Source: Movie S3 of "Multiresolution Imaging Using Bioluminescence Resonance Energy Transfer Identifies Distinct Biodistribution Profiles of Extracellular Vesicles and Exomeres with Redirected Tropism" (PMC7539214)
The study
The authors build PalmGRET, a reporter for extracellular particles, the vesicles and smaller particles that cells release. It is a GFP-Nanoluc fusion carrying a palmitoylation signal from GAP43, designed to attach to the inner face of membranes. They test it in cultured cells, isolated particles and mice.

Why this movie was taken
It is part of the test of PalmGRET for live super-resolution microscopy. Human embryonic kidney 293T cells stably expressing PalmGRET, with no drug treatment described, are imaged alive at 37 °C. Green is the GFP fluorescence of PalmGRET under 488 nm excitation, on an epifluorescence microscope with a 63x oil lens, processed by SRRF (super-resolution radial fluctuations). There is a single panel, an enlarged boxed region of Movie S2. A white arrow marks the place the authors want watched. The printed clock (m:s) runs from 00:00 to 03:23 over 30 frames, about 7 s apart if evenly spaced. Scale bar labelled 200 nm.

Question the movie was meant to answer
What, if anything, changes over a few minutes in the labelled structures of a live cell, particularly at the arrow?

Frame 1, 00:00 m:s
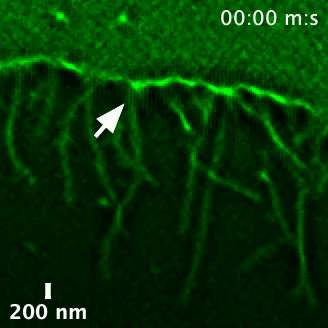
The margin of a living HEK293T cell is outlined here by PalmGRET, which palmitoyl groups should anchor to the inner leaflet of its membranes. GAP43-type tags are generally palmitoylated on Golgi membranes, carried to the plasma membrane, and recycled through endosomes, so the reporter should follow membrane wherever it goes, including into protrusions and released vesicles. The cell body lies above a bright, gently scalloped border, probably plasma membrane seen nearly edge-on, where more reporter lies in the light path. The duller signal within is probably out-of-focus membrane plus internal pools, and the two bright spots there could be endosomes or other carriers.

From the border the cell has put out many slender processes, some bent, crossing or apparently forked. They are probably filopodia, which actin bundles push outward, or retraction fibres, adhesive tethers left as an edge withdraws; without an actin marker or motion, one frame cannot separate them. A few short segments and spots look detached, but may join the cell out of focus.

At the arrow, a thin process meets the margin where a strongly labelled stretch gives way to a fainter one. The movie tests whether membrane here extends, retracts, remodels or sheds particles; no release can be claimed yet.

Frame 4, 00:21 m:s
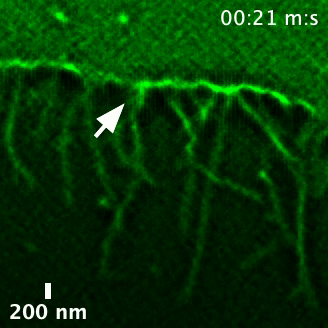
The cell remodels the proximal parts of its processes within seconds, while most distal ends stay put. At the arrow, what was a bright corner of the margin has become a short, strongly labelled stub leading into the thin process, built up over successive time points. Membrane may be drawn into the process base there, or the base may have shifted or tilted into focus; PalmGRET brightness alone cannot distinguish these, and nothing has detached.

Further along the margin, a kinked process straightened within about 7 s and stayed straight, as expected if it is a flexible tube that came under tension between the cell and a distal attachment. Steady tips favour adhered filopodia or retraction fibres over actively lengthening ones. Nearby, a seemingly detached segment now runs through a bend into the process beyond it, supporting the earlier caution about isolated pieces. The border's scallops also shift, probably through cortical actin, while the two internal spots barely move.

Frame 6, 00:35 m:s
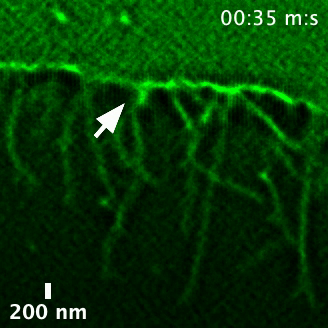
The cell keeps the labelled stub at the arrow while its processes bend and slide around largely fixed distal ends. The stub has become broader and brighter without clearly lengthening, and it still leads into the thin process. That favours a persistent base over a passing flicker, perhaps membrane gathering where the process meets the cortex, although a small tilt into focus remains possible. Nothing has pinched off.

Along the margin, a zigzag process has smoothed its sharp kink, and its upper end now reaches closer to the border, as expected if slack in a flexible tube is being redistributed.

Farther along, a long oblique process that seemed continuous with a vertical one by 00:21 has changed course: its outer end now bends aside, while the vertical process runs more directly toward the cell. They were probably two processes overlapping or touching, though a broken junction or a lateral slide along a shared attachment would look similar. The vertical process's far end barely moves, again suggesting adhesion.

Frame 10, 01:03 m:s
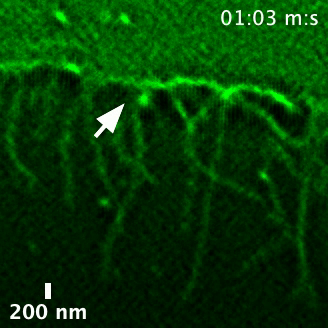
The cell gathers the membrane at the arrow into a rounded, strongly labelled bead. The stub's outer end is already swelling into a bead at 00:42, and as the bead brightens the link to the margin dims, most clearly between 00:56 and 01:03. The bead forms about where the stub's outer end was and its centre shifts outward by less than 0.1 µm, so the neck probably thinned or tilted out of focus rather than the bead travelling. The link stays brighter than the medium on the bead's far side, so this is a dim neck rather than a proven break. It could be an early step in budding, or a swelling on the thin process; release is not shown.

Farther along, the margin draws into inward-bowed arches meeting at a sharper cusp where processes converge. Adherent cells take this shape when cortical tension pulls the edge between anchored points, which fits retraction fibres somewhat better. Beside the cusp, a short segment swings until it meets its neighbour, forming a V; contact or crossing is likelier than fusion.

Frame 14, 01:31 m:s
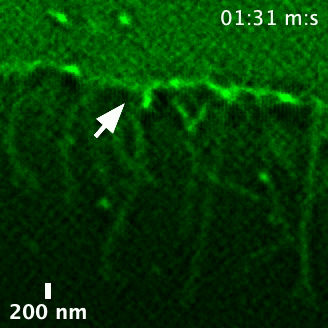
The cell still holds the labelled membrane at the arrow: the bead draws out into a short rod that runs into the margin. The link was stronger at 01:10, faint again at 01:17, then stronger at 01:24 and continuous at 01:31. This weakens the earlier budding reading, since a severed vesicle would not be expected to reattach repeatedly in one place. More likely, a persistent tether or process base flexes in and out of focus, perhaps with membrane flowing through it.

Farther along, the oblique process beyond the cusp blurs at 01:17 and is largely lost by 01:24, leaving haze. It probably lifted out of focus, as no tip is seen withdrawing, though detachment is possible. The neighbouring arch flattens over the same interval, consistent with locally changed cortical tension or a tilted edge. Many other processes have dimmed, and in the wider field so have those of distant cells, while the cell body and the distal spots keep their brightness. That points to slow defocus more than bleaching, so fading alone does not show retraction. The V and the distal bright spots stay in place, suggesting lasting attachment.

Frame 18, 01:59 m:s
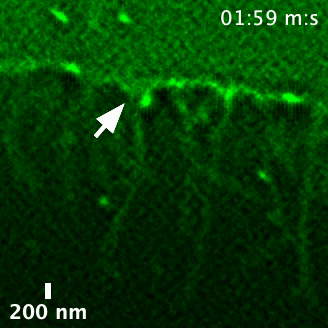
The cell brings a process back into view at the cusp while keeping the arrowed membrane attached. From 01:38 a faint strand descends from the cusp, and by 01:45 it is a curved process with a thickened base. A process followed nearly the same course from the cusp until about 01:17 and then faded, so this is most likely that tether returning to focus rather than new growth; no advancing tip is seen. The base persists at 01:59, though the outer part dims.

The V's right arm fades as this strand appears, but both are visible at 01:45, so the arm did not simply swing to the cusp. The V then breaks up into a blurred patch, which weakens my earlier suggestion of lasting attachment there and favours a transient crossing.

At the arrow, the rod shortens against the margin by 01:45, then rounds into a bead still joined by a neck, more like a flexing or reshaping process base than release. Inside the cell, a streak above the cusp appears at 01:38 and is gone by 01:59, perhaps a membrane fold or carrier crossing focus.

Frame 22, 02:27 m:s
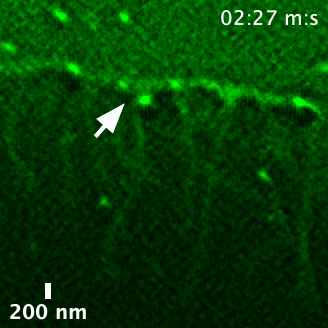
The cell rounds up the membrane at the arrow again but does not release it. The short neck still visible at 01:59 shrinks until, by 02:27, a compact bead sits beside the margin with only a dim link. The bead has not moved outward, and a faint process still continues beyond it. Having seen this separation reverse once already, I still favour a reshaping process base over a budding vesicle, though one frame cannot exclude a severed neck.

Farther along, the strongly labelled margin patch gains a tapered tail by 02:20, which curves away from the cell by 02:27. This could be a rim or process base sliding into focus, or membrane redistributing along the edge. The cusp broadens and its process fades, consistent with relaxing tension or defocus.

Inside the cell, labelled spots appear near opposite edges of the view, at 02:13 and 02:20, and persist. They may be endosomes or other carriers arriving, although their routes are not seen. The distal spots remain fixed.

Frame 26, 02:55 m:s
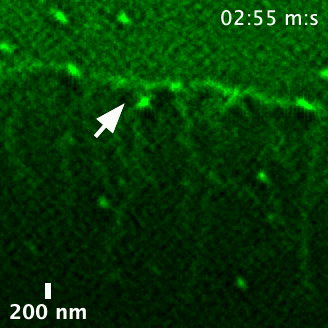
The cell keeps its membrane at the arrow, again stretching and re-rounding it rather than releasing it. The bead's link strengthens by 02:34, and it draws out into a short rod joined to the margin, clearest at 02:48. By 02:55 it is compact again, with its dimmest link so far and almost no outward displacement. This second rejoining makes a severed neck at 02:27 unlikely and supports a flexing process base.

Well beyond the margin, a new PalmGRET-labelled spot arrives: there is at most a faint smudge at 02:41, then a bright, fixed spot at 02:48. The two older distal spots do not jump in brightness with it, so a focus change shared by the whole view does not explain it. A particle settling from the medium is likelier than a process tip, but no path from this cell is seen, and the arrowed bead remains.

The cusp blurs, then resolves at 02:55 into crossing thin strands, probably overlapping folds or process bases. The nearby margin patch straightens its tail. Inside, the spot near the far edge leaves view at 02:34 and returns. The wider field shows a spot shifting about half a micrometre beyond the edge and coming back, next to a cluster of labelled spots, so it is probably a moving carrier rather than one that vanished.

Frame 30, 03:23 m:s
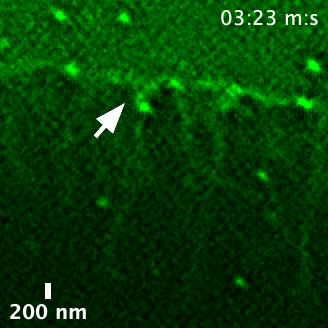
The cell ends the movie with the arrowed membrane still attached but farther out. The link is at its dimmest at 02:55 and then strengthens: strands fan from bead to margin at 03:09, and by 03:23 the bead sits on a clear, curved neck with a faint process beyond. Its centre moves outward by about 0.17 µm over this half minute while the nearby margin hardly shifts, so the neck lengthens. Outward pull along the tether, a base flexing through focus, or slow budding could each do this. The repeated rejoining still favours a reshaping process base; the movie shows no release here, though it cannot exclude budding later.

Inside, a faint streak appears near the far edge at 03:02, lies deeper in view at 03:09, then is a bright compact spot by 03:23. In the wider field another spot is still just beyond the edge at 03:02 and 03:09, so these are probably separate carriers rather than one tubule rounding up. The spot at the opposite edge fades.

The cusp's crossed strands merge into a patch, and a faint process below it becomes visible again, probably refocusing. The distal spots, including the late arrival, stay fixed, consistent with attachment to the substrate.

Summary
PalmGRET is designed to be anchored by palmitoyl groups to the inner face of membranes, and here it outlines a HEK293T cell's margin and its slender processes, probably filopodia or retraction fibres. The processes bent and changed course while many distal points stayed put (00:00–00:35), as expected of flexible tubes held by adhesions.

At the arrow, the cell built a bright corner into a stub leading into a thin process (00:21–00:35). The stub's end rounded into a bead from 00:42, with a dim link by 01:03; it drew out into a rod (01:31), rounded (02:27), became a rod again (02:48), rounded (02:55), and ended as a bead on a neck (03:23). Cortical tension, tether flexing or membrane flow could drive this cycling.

The margin drew into arches around a cusp, and by 02:27 its labelling was patchier. Most processes faded, here and on distant cells in the wider field, while the cell body did not dim and most specks on the cell-free ground brightened. This is best explained by slow focus drift, perhaps toward the glass, so retraction is not established.

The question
The movie answers partly. Labelled membrane clearly changes within seconds to minutes: at the arrow it goes from corner to stub (00:00–00:35), bead (01:03), rod (01:31), bead (02:27) and necked bead (03:23). The link dims and strengthens repeatedly, which favours a still-attached structure over a severed vesicle. Some of its dimming may reflect focus, since the margin beside it fades too.

By comparison with the wider field's 10 µm bar, the narrow side of the bar here marks 200 nm and the view spans about 10 µm. The bead moves in and out by 0.1–0.2 µm, then outward from 02:34, ending about 0.2 µm farther out than at 01:03. The change is therefore a budding-like protrusion that lengthens slightly, but no release is seen. Without depth information or an actin or scission marker, the movie cannot separate budding attempts from flexing through focus.

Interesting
1. The arrowed bead rounds and stretches repeatedly at one site. It could be a stalled bud, a membrane reservoir at a process base, or a tension-driven swelling; in other work a jump in membrane tension makes swellings on tubes pulled from HEK293T-derived membrane vesicles (PMC9950420). I am moderately confident that it reshapes, but not of the cause. Fast volumetric imaging with actin and ESCRT-III markers, or correlative electron microscopy, would test it.

2. Two distal spots stay put and do not fade while neighbouring processes do, and another arrives abruptly between 02:41 and 02:48. The early two could be adhesion sites, fibre swellings or deposited particles; the late one is more likely a settling particle, from an unknown source. I am confident of the persistence and the sudden arrival, but not of identity. Adhesion and tetraspanin markers, with a cell-free control for settling particles, would help.

3. Spots inside the cell come and go at the far edge, ending with a bright compact one at 03:23. The wider field shows several labelled spots moving near a cluster just beyond the view, so more than one endosome-like carrier is probably involved. My confidence in linking them is low at 7 s intervals. Faster tracking with Rab5, Rab11 or CD63 markers would test it.

